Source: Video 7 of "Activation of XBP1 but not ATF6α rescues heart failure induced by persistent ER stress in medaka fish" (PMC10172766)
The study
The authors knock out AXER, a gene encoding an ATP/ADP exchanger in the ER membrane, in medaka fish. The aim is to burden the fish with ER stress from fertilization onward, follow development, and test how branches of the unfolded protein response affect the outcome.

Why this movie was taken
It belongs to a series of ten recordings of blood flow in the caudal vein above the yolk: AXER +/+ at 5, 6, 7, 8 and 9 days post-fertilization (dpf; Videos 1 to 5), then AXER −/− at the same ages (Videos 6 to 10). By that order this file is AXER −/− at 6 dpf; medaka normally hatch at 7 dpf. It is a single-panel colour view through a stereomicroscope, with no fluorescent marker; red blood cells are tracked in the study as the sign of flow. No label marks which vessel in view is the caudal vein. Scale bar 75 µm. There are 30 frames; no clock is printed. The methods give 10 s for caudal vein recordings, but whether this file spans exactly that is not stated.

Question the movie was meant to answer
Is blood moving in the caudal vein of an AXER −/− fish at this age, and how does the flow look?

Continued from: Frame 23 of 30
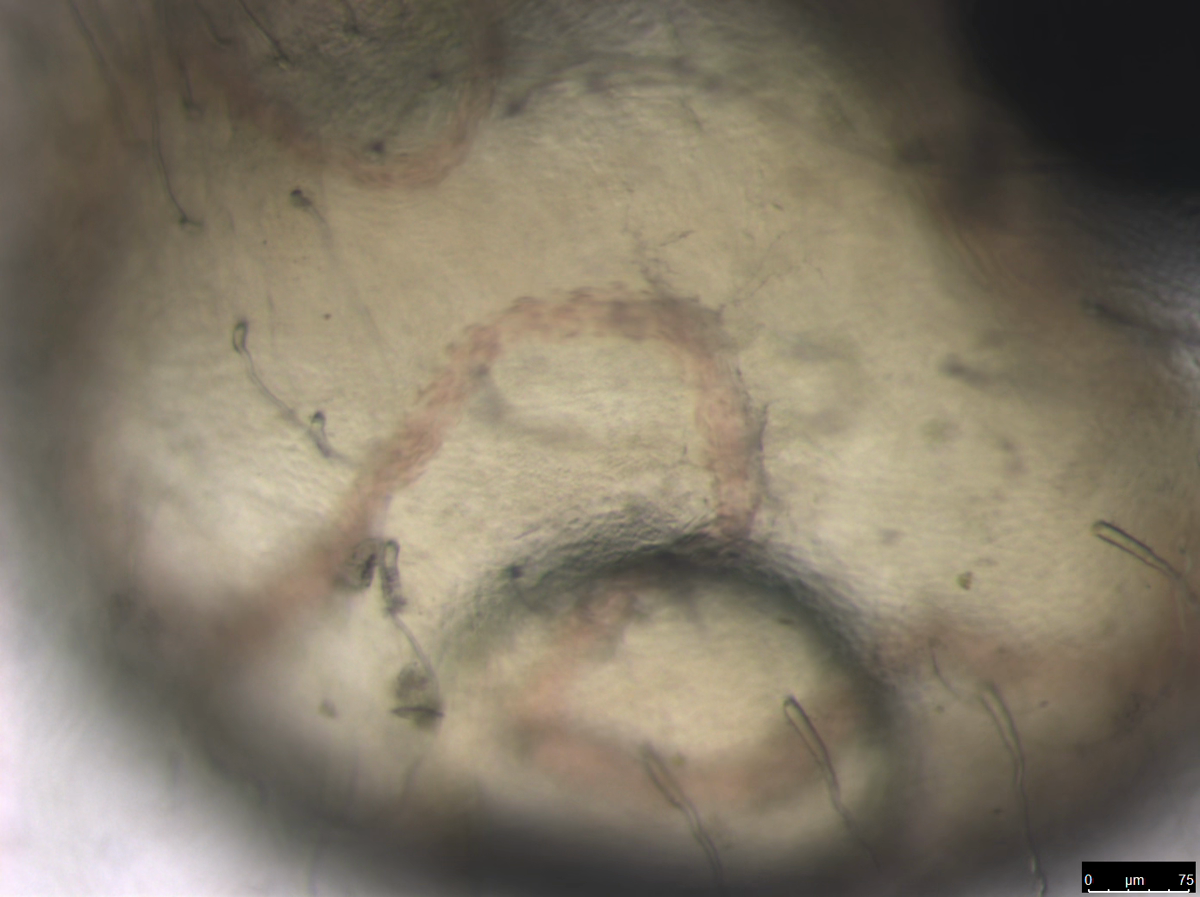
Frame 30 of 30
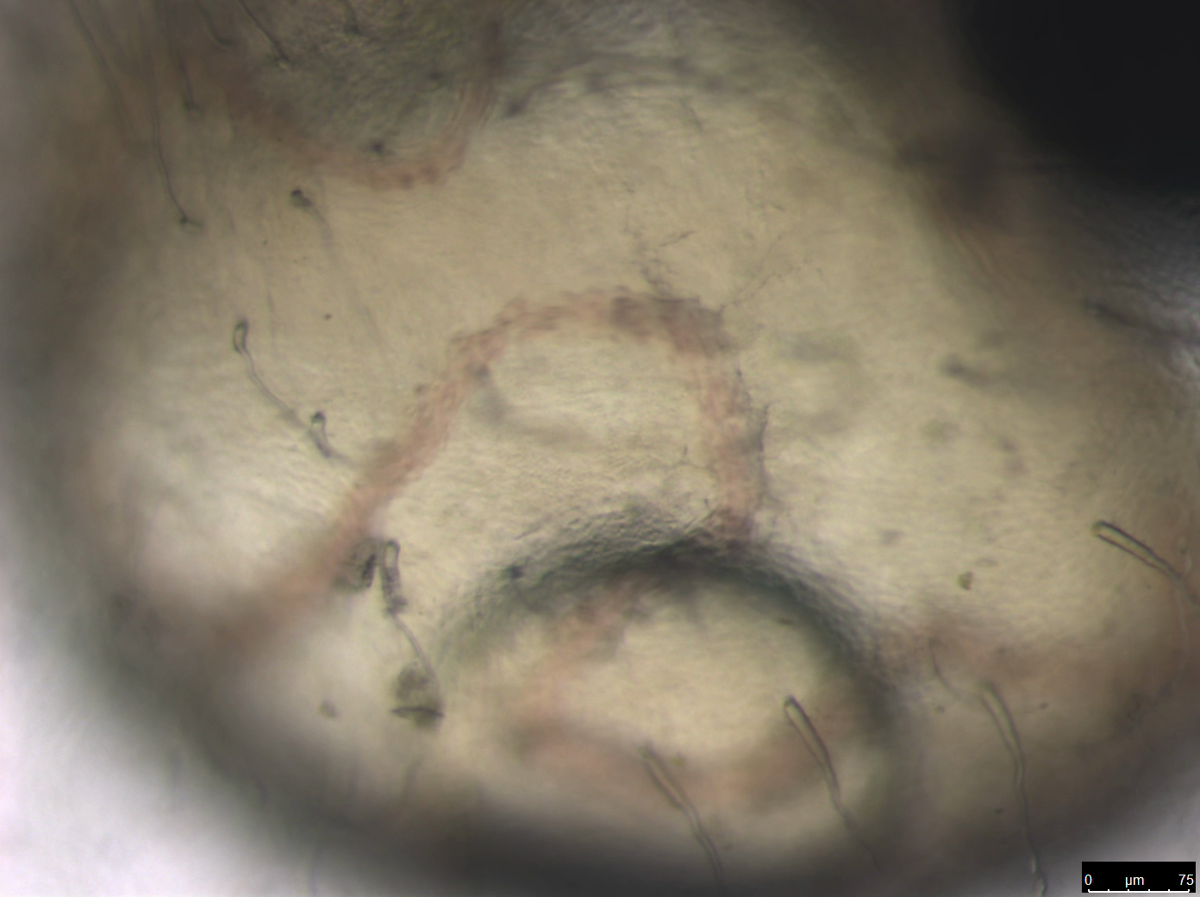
The mutant's heart, if the region beside the possible eye is the heart, is still filling and emptying on schedule. Haemoglobin darkens the farther part at frame 24, the part nearer the eye at frame 25, fades at frame 26, touches only the outermost edge of the farther part at frame 27, reddens the nearer part at frame 28 and is dwindling there at frame 29. By frame 30 only the outermost edge is darkened again. The nearer part has thus filled at frames 19, 22, 25 and 28, without a skipped or altered beat. The farther part's signal has been moving outward and weakening in the frames that catch it, which fits a cycle slightly off the frame interval better than a failing chamber.

Red cells keep stepping along the arching yolk vessel toward the oil droplet, by about 30 to 40 µm per frame, no slower than at the start. The arch and the loop beside the body both remain filled, with no lasting change in calibre. This AXER mutant therefore still circulates blood forward at 6 dpf, without progressive slowing, pooling or draining. Whether its flow is slower than in wild type cannot be told from this fish alone.

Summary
In a medaka embryo, the heart drives red cells through the body, and yolk veins return them to it. AXER supplies ATP to the ER, so its loss should strain protein folding, possibly in heart and vessel cells too. This 6 dpf mutant nevertheless kept its yolk vessels filled from frame 1 to 30. In the arching vessel, probably the caudal vein, the red-cell pattern moved about 32 µm per frame along the vessel, over the crest and down toward the oil droplet. The moving blood can be traced on past the droplet, along the yolk toward the presumed heart. This step stayed the same from the first third of the movie to the last, within a column of nearly constant width (about 30 µm). Beside the possible eye, two neighbouring blurred compartments, probably the heart, filled with haemoglobin in turn. The part nearer the eye filled at frames 3, 6, 9, 12 to 13, 16, 19, 22, 25 and 28; the farther part usually darkened one frame before. One steady cycle of about 3.16 frames accounts for most of this, with no sign of a skipped beat. If the file spans 10 s, frames are about 0.33 s apart and the flow is roughly 100 µm/s, but that timing is unconfirmed.

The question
Yes, blood is moving in this AXER −/− fish, and the flow looks continuous and one-way. The pattern shifts in the same direction in every interval, by about 25 to 40 µm, while pigment cells and chorion filaments stay in place. The same measurement finds no displacement in the AXER −/− recording placed at 9 dpf, and only about 3 µm per frame in the one placed at 7 dpf. In the AXER +/+ recording at 6 dpf it finds about 44 µm per frame. This mutant's flow is therefore far from stalled, though perhaps a quarter slower than that one wild type. One fish of each genotype, different stretches of vein and unconfirmed frame timing cannot show that flow is reduced. No pulse in step with the presumed heart was detected in the vein, but 30 frames could miss a weak one. The caudal vein is unmarked; its identity rests on the similar winding vein seen in the other recordings.

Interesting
First, the two compartments fill out of step in nearly every cycle, for example at frames 2–3, 5–6, 18–19 and 24–25. Atrium and ventricle probably still beat in sequence without AXER. If frames are 0.33 s apart, the rate could be about 57 or about 123 beats per minute, and the filling order reverses between these readings. The faster is nearer published medaka rates (PMC11346936, PMC7005164). I am fairly confident of a regular pump, less of chamber identity. Fast imaging of a cardiac reporter line would settle both.

Second, the vein keeps its width and its flow step while the presumed heart fills and empties. Pulses may be damped before reaching it, as expected in a vein, or each beat may be weak. Confidence is low, because motion is averaged over whole frame intervals. High-speed imaging of vessel walls and red cells in matched siblings would separate these.

Third, the mutant's near-normal flow here contrasts with the roughly tenfold smaller step in the recording placed at 7 dpf. Circulation may fail abruptly within about a day, through a weaker pump, a change in the vessels, or general decline. Different fish could also explain part of it. Following the same mutants hourly, with heart rate and vein calibre measured together, would show which fails first.

